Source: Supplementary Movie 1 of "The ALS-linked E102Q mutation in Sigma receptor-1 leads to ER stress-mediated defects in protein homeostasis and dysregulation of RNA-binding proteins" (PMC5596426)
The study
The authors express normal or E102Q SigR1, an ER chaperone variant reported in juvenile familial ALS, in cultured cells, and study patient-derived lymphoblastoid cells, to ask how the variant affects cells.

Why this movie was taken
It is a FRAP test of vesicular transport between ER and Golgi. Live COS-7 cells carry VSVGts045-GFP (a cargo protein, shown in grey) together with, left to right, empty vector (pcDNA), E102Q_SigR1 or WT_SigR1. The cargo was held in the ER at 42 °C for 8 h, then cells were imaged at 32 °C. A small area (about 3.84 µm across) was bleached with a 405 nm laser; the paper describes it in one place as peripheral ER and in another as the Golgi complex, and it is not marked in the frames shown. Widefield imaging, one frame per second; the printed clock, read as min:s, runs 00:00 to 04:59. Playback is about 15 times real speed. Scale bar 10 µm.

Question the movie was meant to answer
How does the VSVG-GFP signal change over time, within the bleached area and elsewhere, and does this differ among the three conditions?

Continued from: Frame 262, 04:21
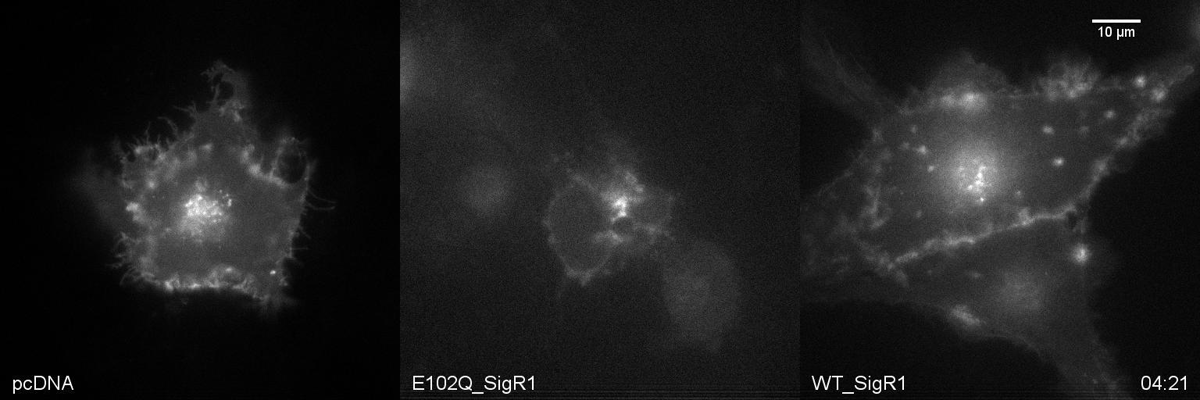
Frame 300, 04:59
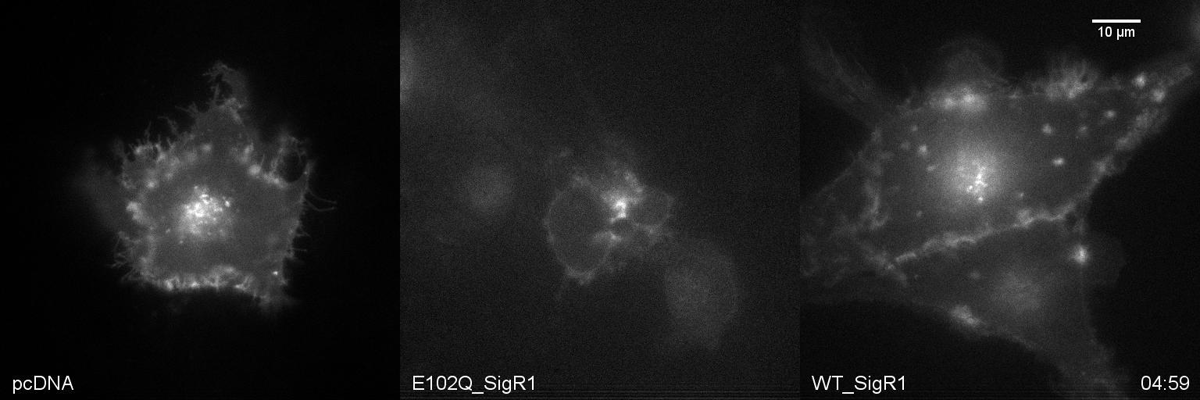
The pcDNA and WT_SigR1 cells end the movie close to a slow steady state, rearranging cargo within their Golgi-like clusters rather than visibly exporting it. The pcDNA cell's VSVG-GFP-bearing grains stay bunched with no bleached patch distinguishable, and the punctum near its margin has almost stopped, which fits a slow endosome.

In the E102Q_SigR1 cell, the bleached hole is smaller, greyer and less cleanly bounded, and its signal is still rising. This is probably late, partial resupply, but the bright remnant's edge has advanced into the hole, about 0.8 µm since bleaching, roughly half of which is the whole cell shifting, so membrane movement is closing it too.

The WT_SigR1 cell regroups its small Golgi-like elements while its lamella spreads into a thinner, fainter sheet, and most puncta stay anchored.

Overall, the pcDNA and WT_SigR1 spots made half of their final gain within about 40 to 50 seconds of bleaching, whereas the E102Q_SigR1 spot took over two minutes and gained far less: at most about 7 per cent of the signal lost, against about a third and a quarter. That is consistent with impaired cargo supply, but one cell per condition, saturated starting values and a small E102Q_SigR1 cargo pool leave the variant's effect unproven here.

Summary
VSVGts045-GFP folds at 32 °C, leaves the ER in carriers and passes through the Golgi to the cell surface. At 00:00 all three cells already hold cargo in a Golgi-like cluster, and the pcDNA and WT_SigR1 cells also carry it at their margins. During the first minute, small cargo-bearing elements rearrange around the pcDNA cluster.

Laser glare marks bleaching at 01:01 and 01:02, and by 01:03 each cluster contains a hole about 4 µm wide. By 01:11 the pcDNA and WT_SigR1 holes have gained a little signal, the E102Q_SigR1 hole almost none. By 01:49 the pcDNA and WT_SigR1 spots are brighter than the nearby cell body; refilling then slows, and the pcDNA patch is hard to pick out by 03:43. The E102Q_SigR1 hole stays dark beyond 03:43, then slowly greys and narrows, and is still filling at 04:59.

Exchange between Golgi membranes, carrier delivery and movement of Golgi elements could all contribute to refilling. No carrier can be followed from the ER into a hole. Surface ruffles keep remodelling while most WT_SigR1 puncta stay anchored.

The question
Partly. Inside the bleached area, the pcDNA and WT_SigR1 cells make half of their final gain within about 40 to 50 seconds; the E102Q_SigR1 cell needs over two minutes (compare 01:11, 01:49, 03:05 and 04:59). By the end they regain at most about a third, a quarter and 7 per cent of the signal lost; these are upper limits because the starting clusters were saturated. Outside it, the unbleached cluster parts change by only about 5 per cent, cell bodies fade slowly by about a tenth, and margins and most puncta retain signal.

The lag fits impaired cargo supply with E102Q; knocking down SigR1 also slowed VSVG-GFP recovery in COS-7 cells (PMC4611717). This movie does not prove it. Each condition has one cell and contrast differs. The spot removed about two-thirds of the brightest cargo in the small E102Q_SigR1 cluster, against about 40 per cent in WT_SigR1 and a third in pcDNA. In other cells, VSVG-GFP spread along the Golgi with a half-time of 1.4 minutes when much cargo was passing early after release and about 6 minutes when little was (PMC9861033), so pool size alone could produce such a lag. Intra-Golgi exchange is not separated from ER-to-Golgi transport.

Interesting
1. The E102Q_SigR1 cell shows thin outlines around rounded regions (01:11 to 04:59), one of them nucleus-sized at about 13 by 18 µm, and little clear surface signal. Cargo may be retained in the nuclear envelope and ER, though vacuoles or cell edges are possible. Confidence is low. DNA and ER markers, plus surface VSVG staining across many cells, would test this.

2. The pcDNA cluster becomes grainier between 01:11 and about 02:50, then stays so while its grains rearrange. This could mean Golgi fragmentation, cargo sorting into domains, or loss of haze; laser damage is another possibility. The graininess is clear, its cause is not. A second-colour Golgi marker, with unbleached and mock-irradiated controls, would separate these.

3. Most outlying WT_SigR1 puncta hardly move for five minutes, so they are probably surface patches or slow endosomes. One pcDNA punctum instead forms in a ruffled fold of the margin at about 03:07, leaves it, drifts about 6 µm and nearly stops, as expected of surface cargo being taken back in. Confidence is moderate. TIRF imaging, a fluid-phase tracer, surface antibody labelling and endosome markers would identify them.

